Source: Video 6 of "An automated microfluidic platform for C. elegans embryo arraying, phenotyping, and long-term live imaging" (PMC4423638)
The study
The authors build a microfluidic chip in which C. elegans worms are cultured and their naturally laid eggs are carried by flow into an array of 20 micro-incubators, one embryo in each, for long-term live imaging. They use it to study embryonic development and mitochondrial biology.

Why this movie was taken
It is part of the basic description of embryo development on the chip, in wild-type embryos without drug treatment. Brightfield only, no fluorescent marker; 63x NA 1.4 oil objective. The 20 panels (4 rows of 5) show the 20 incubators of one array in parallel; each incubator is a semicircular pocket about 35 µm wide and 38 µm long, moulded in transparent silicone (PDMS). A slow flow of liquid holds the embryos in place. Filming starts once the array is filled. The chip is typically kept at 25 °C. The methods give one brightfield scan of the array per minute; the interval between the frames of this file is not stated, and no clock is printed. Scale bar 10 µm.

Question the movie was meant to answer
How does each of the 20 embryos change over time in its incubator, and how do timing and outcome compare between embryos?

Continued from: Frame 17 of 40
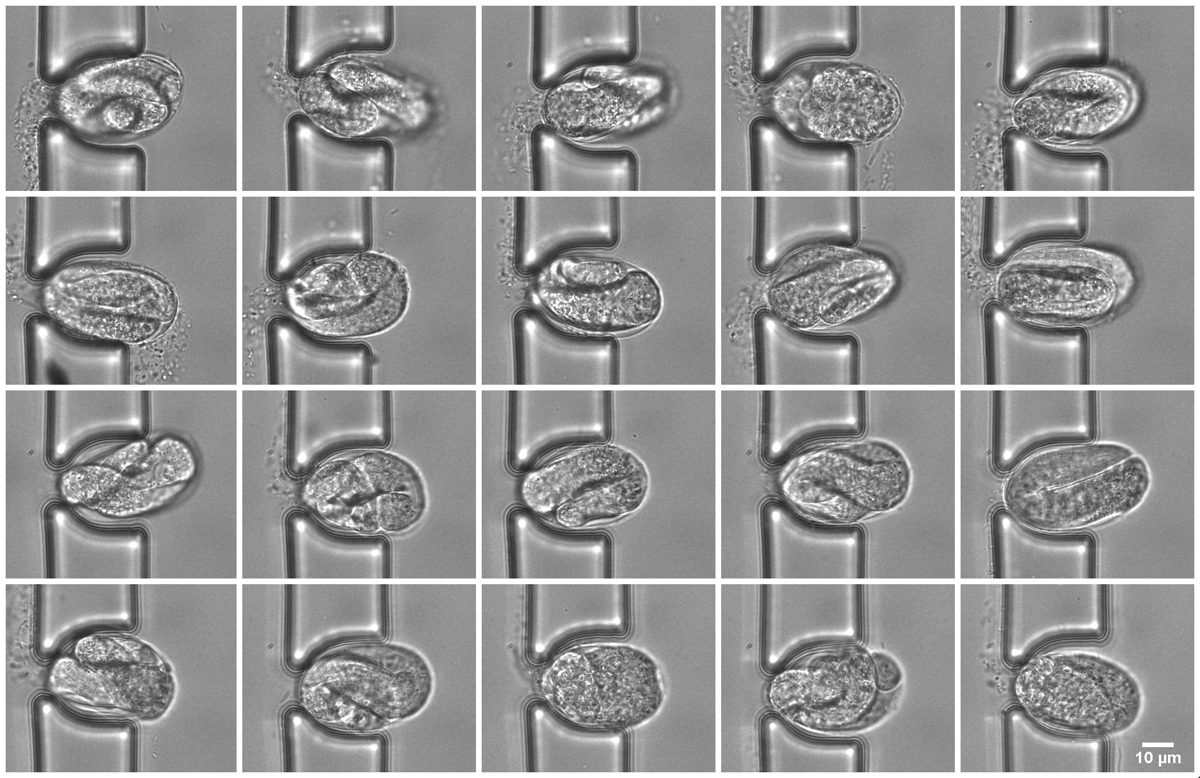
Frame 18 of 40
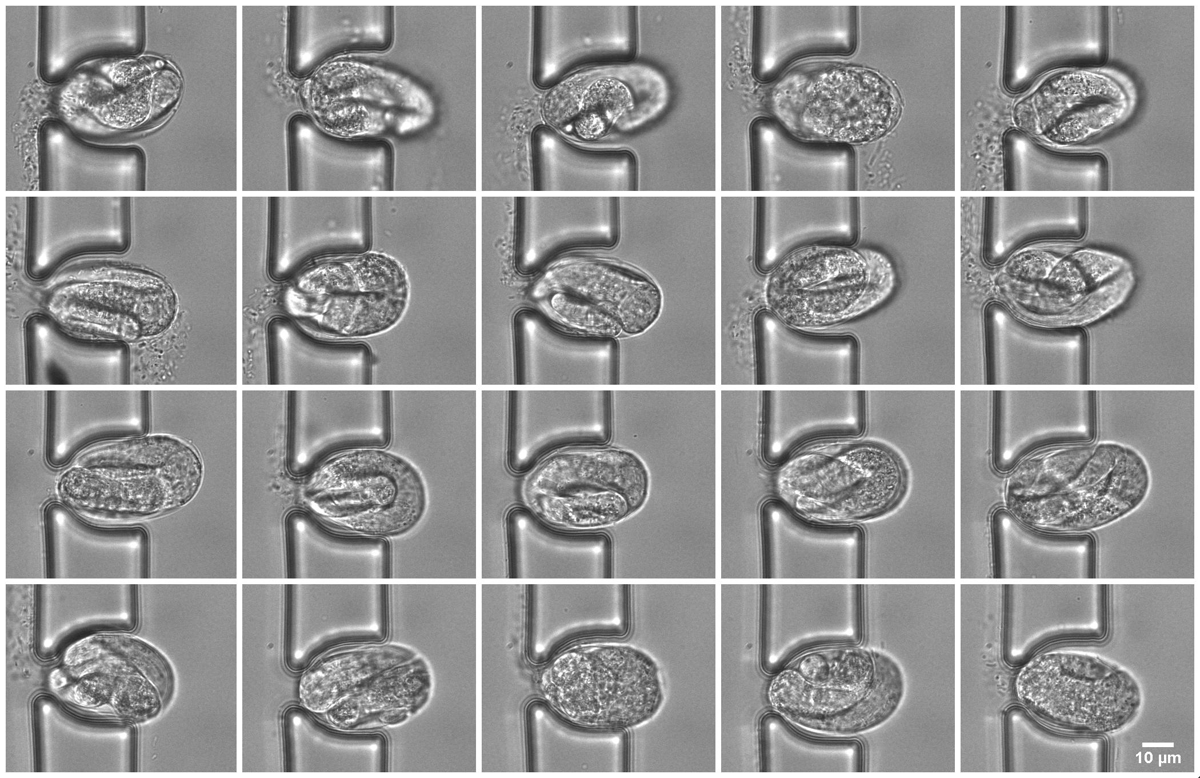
The elongated bodies are now packed as nested hairpins, the arrangement expected when epidermal squeezing makes a worm longer than its unyielding shell. In the third row's second embryo, the S-shaped limbs give way to a narrow, round-ended limb lying inside a broad U of body. Three widths of body thus cross one focal plane, so it is probably past two-fold. The first in that row loses its twisted notch and shows two limbs lengthwise, the outer one curving round the open end. These abrupt swaps still fit muscle-driven rolling, though that egg also comes into sharper focus.

The third row's last embryo replaces its fine straight line with obliquely crossing limbs, as expected if the line was a seam between limbs that have since shifted.

In the top row's fourth, the granular mass stays drawn back from the pale channel end for a third frame, so the gap is lasting rather than a passing focal view. The bottom row's last gains a short internal crease, consistent with the bend it already showed from another side. The third there remains granular with its shallow notch.

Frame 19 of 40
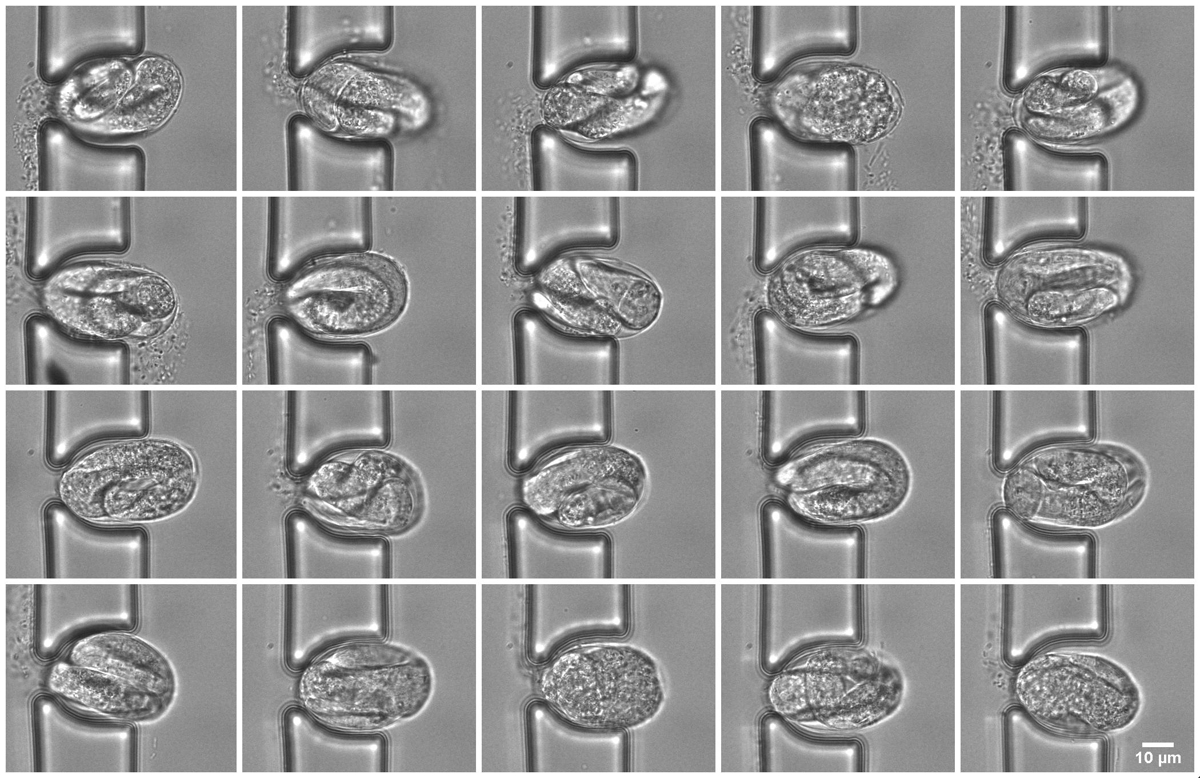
Body-wall muscle probably keeps turning the folded worms inside their shells. In other studies of elongating embryos, muscles contracting along one side bend and rotate the body (PMC11189629), so one focal plane cuts different limbs from frame to frame. In the second row's second embryo, cross-cut limbs give way to a smooth inner loop with an outer limb wrapped round the shell's open end. The third row's second does the reverse, trading its nested hairpin for a twisted stack. Such swaps in both directions show re-coiling, not stepwise folding, and no net lengthening can be read from them. The bottom row's fourth also loses its large rounded lobe to narrower, cross-wise boundaries.

The bottom row's last embryo replaces its short crease with a longer oblique contour, as its early bend lengthens into a fold or turns further into view. In the top row's fourth, the paler channel end persists around the granular mass and no fold appears. The bottom row's third keeps its notch and otherwise remains granular.

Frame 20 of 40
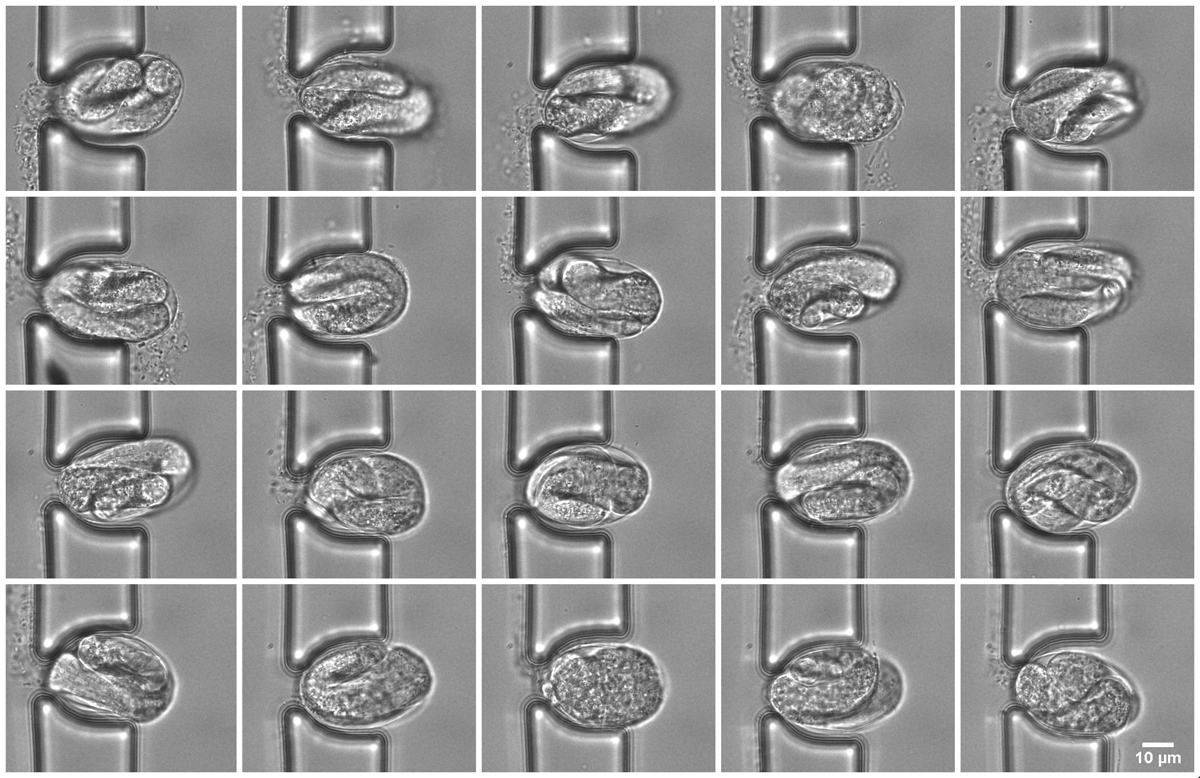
The bottom row's last embryo is now clearly folded: its oblique contour has become a deep, S-shaped cleft between rounded granular lobes. It first bent around frame 12, so continued epidermal squeezing is a good explanation, although a turn may have helped expose the cleft. Its neighbour, the third, took on its shallow notch at about the same time but has not deepened it. A small clear pocket now lies over that notch, and small rounded bodies sit between embryo and shell at the channel end, possibly cells shed from a body that has not closed properly. The top row's fourth still has no clear fold.

In the folded embryos, body-wall muscle probably keeps re-coiling the worm. The bottom row's second embryo swaps lengthwise contours for a limb tucked beside a notch, while the fourth shows a rounded limb lying inside the shell. The third row's first brings a smooth, paler limb alongside a coarsely granular one, but part of that egg has tilted out of focus.

Similar granular and paler limbs lie side by side in the second row's second embryo. The granular stretch is probably intestine, where yolk and gut granules become concentrated, and the paler one possibly head.

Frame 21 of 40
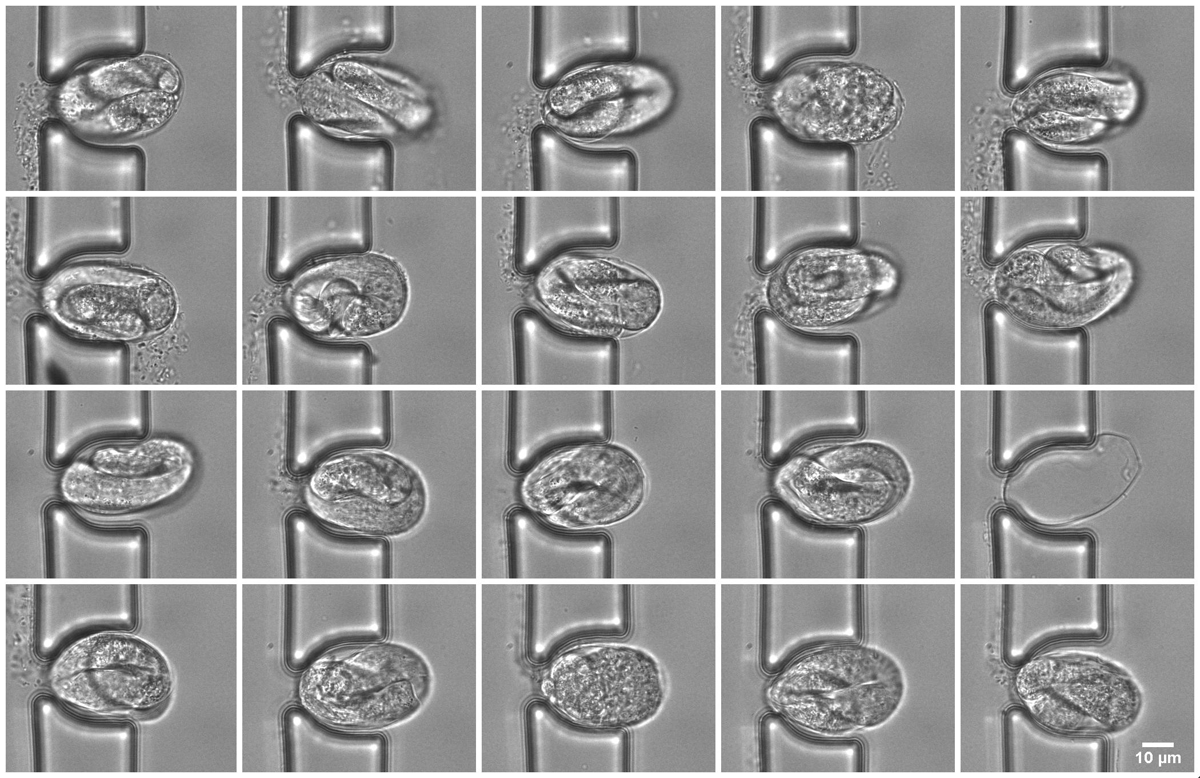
The first worm of the array has hatched: the third row's last incubator now holds only an empty eggshell, still oval, smooth at the narrow channel and crumpled at the pocket's open end. The larva probably left by that crumpled end and was carried or crawled away, but the exit was not caught. In nematodes, hatching is thought to combine enzymatic weakening of the shell, in which chitinases take part (PMC8174485), with the worm's own pushing; the frames show neither. This embryo was among the earliest to fold, so its early exit supports an age lead.

Its fellow leader, the third row's third, is still re-coiling inside its shell, so similar early shape did not mean identical timing. The bottom row's last embryo keeps a deep oblique cleft, supporting real folding. The top row's fourth still lacks a clear fold, and the bottom row's third has not gone beyond its shallow notch.

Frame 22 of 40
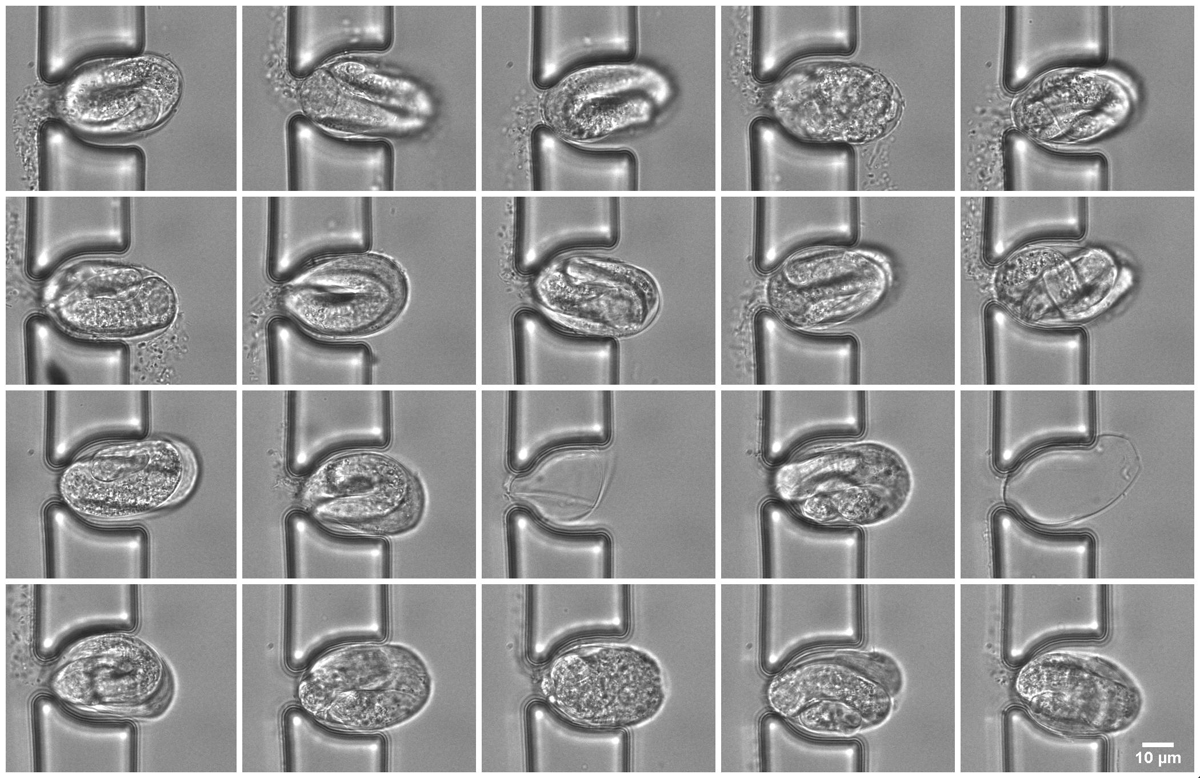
The second worm has hatched, and it is the other early leader: the third row's third embryo was coiled inside its shell one frame ago, and now only a thin, creased, collapsed envelope remains. The larva itself is not seen leaving, so flow probably carried it off. With the two leaders exiting in consecutive intervals, I made too much of their timing difference last time; their matched early folding did predict nearly matched hatching. The empty shell's limp folds suggest it was weakened, torn or no longer propped up by the worm, but do not show which.

The remaining folded embryos are still re-coiling. In the first embryos of the third and bottom rows, the body draws back from the shell's open end, leaving a paler crescent, probably perivitelline fluid or an out-of-focus limb. The bottom row's last embryo loses its oblique cleft to faint cross-wise bands, probably by rolling. The third there keeps the shallow notch, with a clear pocket over it and small rounded bodies at the channel end, but does not fold further; the top row's fourth still shows no clear fold.

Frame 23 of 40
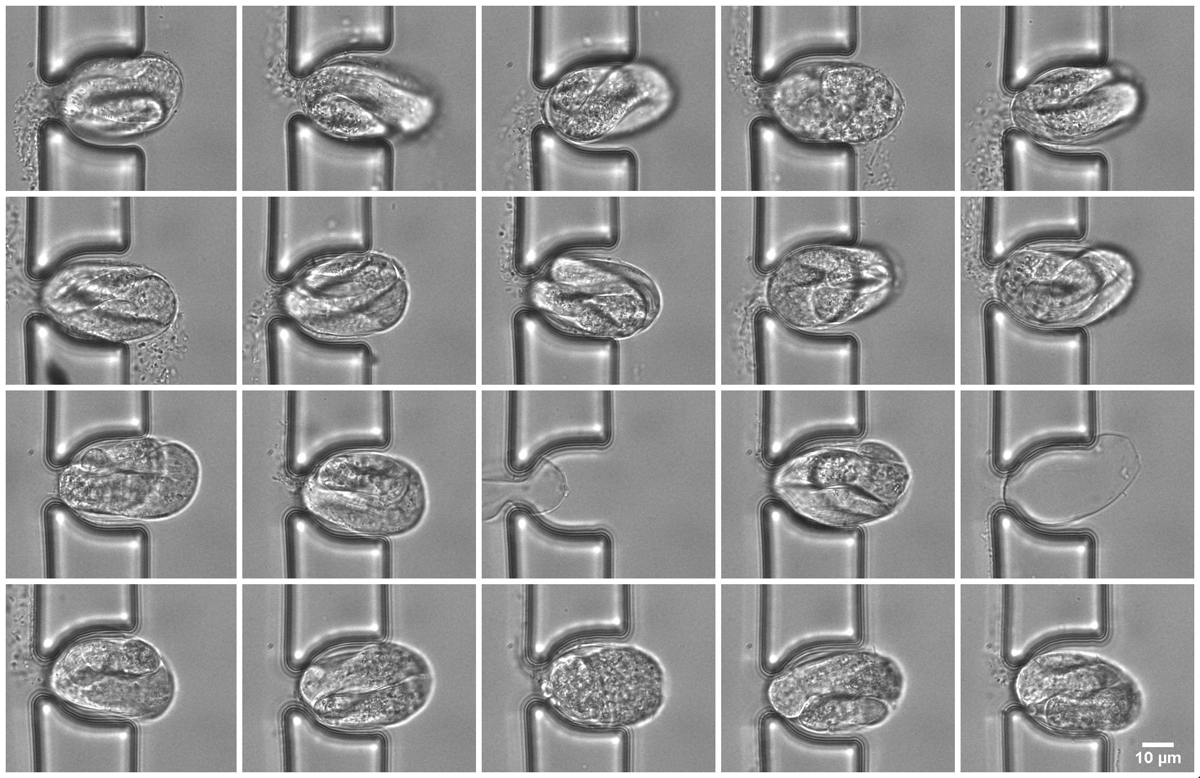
The hatched worm's empty shell now shows how little of the egg's shape the spent envelope can hold. In the third row's third incubator, it has been drawn into the narrow channel and pinched into a neck, with only a small bulge left in the pocket. Flow probably pulled it there after hatching had weakened or opened it. The neighbouring shell in the last incubator keeps its oval outline, so the two probably differ in damage or seating.

No further embryo has hatched. In the first embryos of the third and bottom rows, the body again fills the shell's open end, so the paler crescents were temporary, consistent with re-coiling. The third row's first also shows a fine lengthwise line, possibly a pharyngeal lumen but equally a seam between limbs. The bottom row's last regains a distinct lengthwise cleft, supporting a roll rather than lost folding. The top row's fourth shows a rounded granular patch but no clear fold; the bottom row's third remains granular.

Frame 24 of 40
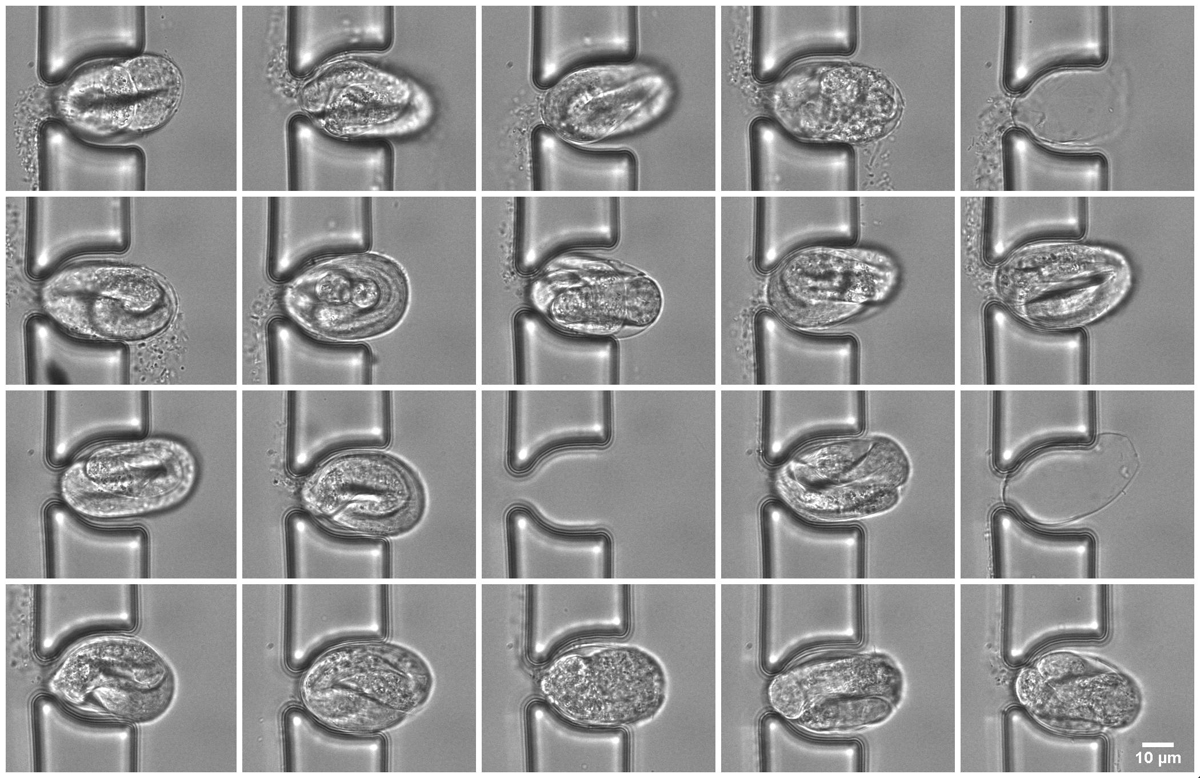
The third worm has hatched, from the last incubator of the top row: it was still folded in its shell one frame ago, and now only a faint, sagging envelope remains. With this exit, the three embryos I suspected were older in frame 1 are the first three to hatch, so the order probably reflects an age difference already present at the start. In the third row's third incubator the spent shell is gone, probably carried through the channel by flow now that no stiff body held it.

The other folded worms keep re-coiling. The second row's second embryo now shows nested outer coils around small, round profiles, probably limbs cut across, so the body is long and thin and may be nearing hatching. The third row's first loses its fine lengthwise line in a turn, leaving seam or lumen unresolved.

In the top row's fourth, rounded lumps replace the single granular patch without forming worm limbs; abnormal morphogenesis is becoming plausible. The bottom row's third remains granular.

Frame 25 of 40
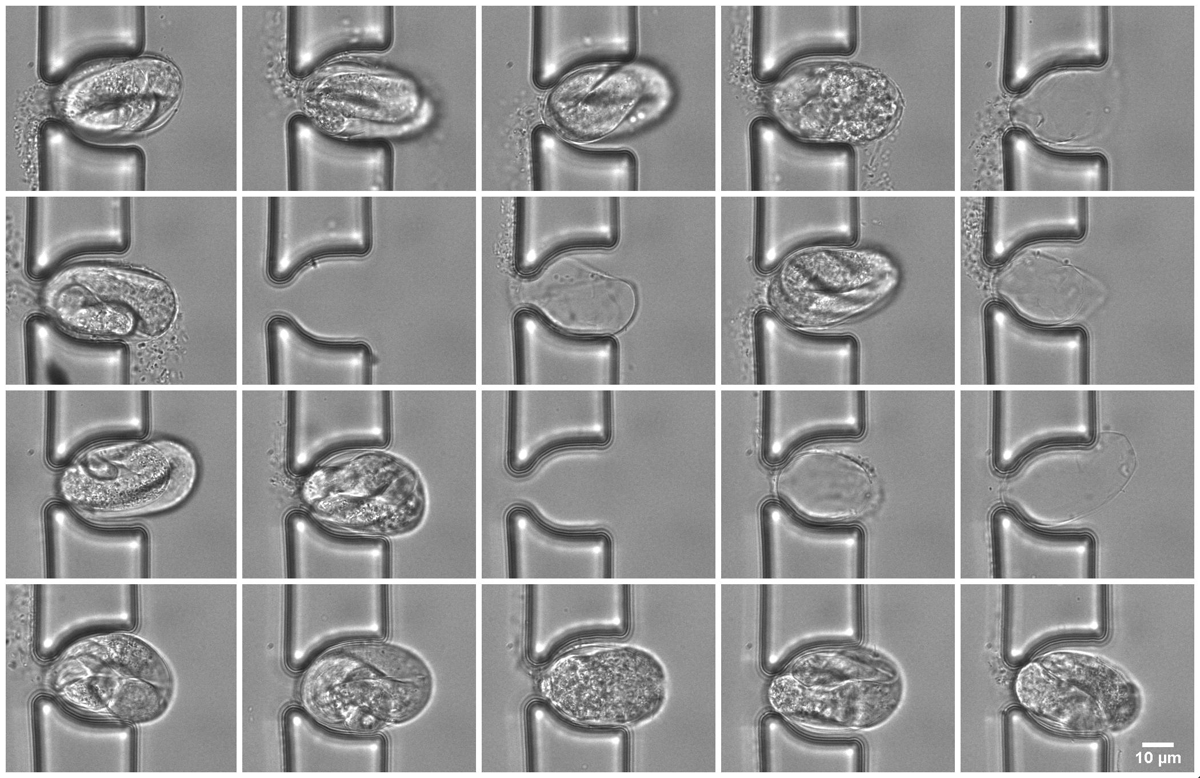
Hatching now reaches the second wave of the array: four worms leave their incubators within one interval. In the second row's third and last and the third row's fourth incubators, thin, wrinkled envelopes replace the coiled bodies, so these larvae have escaped. The second row's second incubator is completely empty. Its nested coils looked near hatching one frame ago, so it probably hatched and lost its shell to flow, although loss of the whole egg cannot be excluded.

These four were already folding or rolling by frame 10, behind the first three to hatch. Hatching order therefore broadly repeats folding order, as expected if embryos of different ages develop at similar rates. Their clustering says little about synchrony within minutes, because the frame interval is unknown and no exit was caught in progress.

The remaining folded worms, including the second row's first and third row's second, are still re-coiling. The top row's fourth stays lumpy without worm limbs and the bottom row's third granular, so both fall further behind.

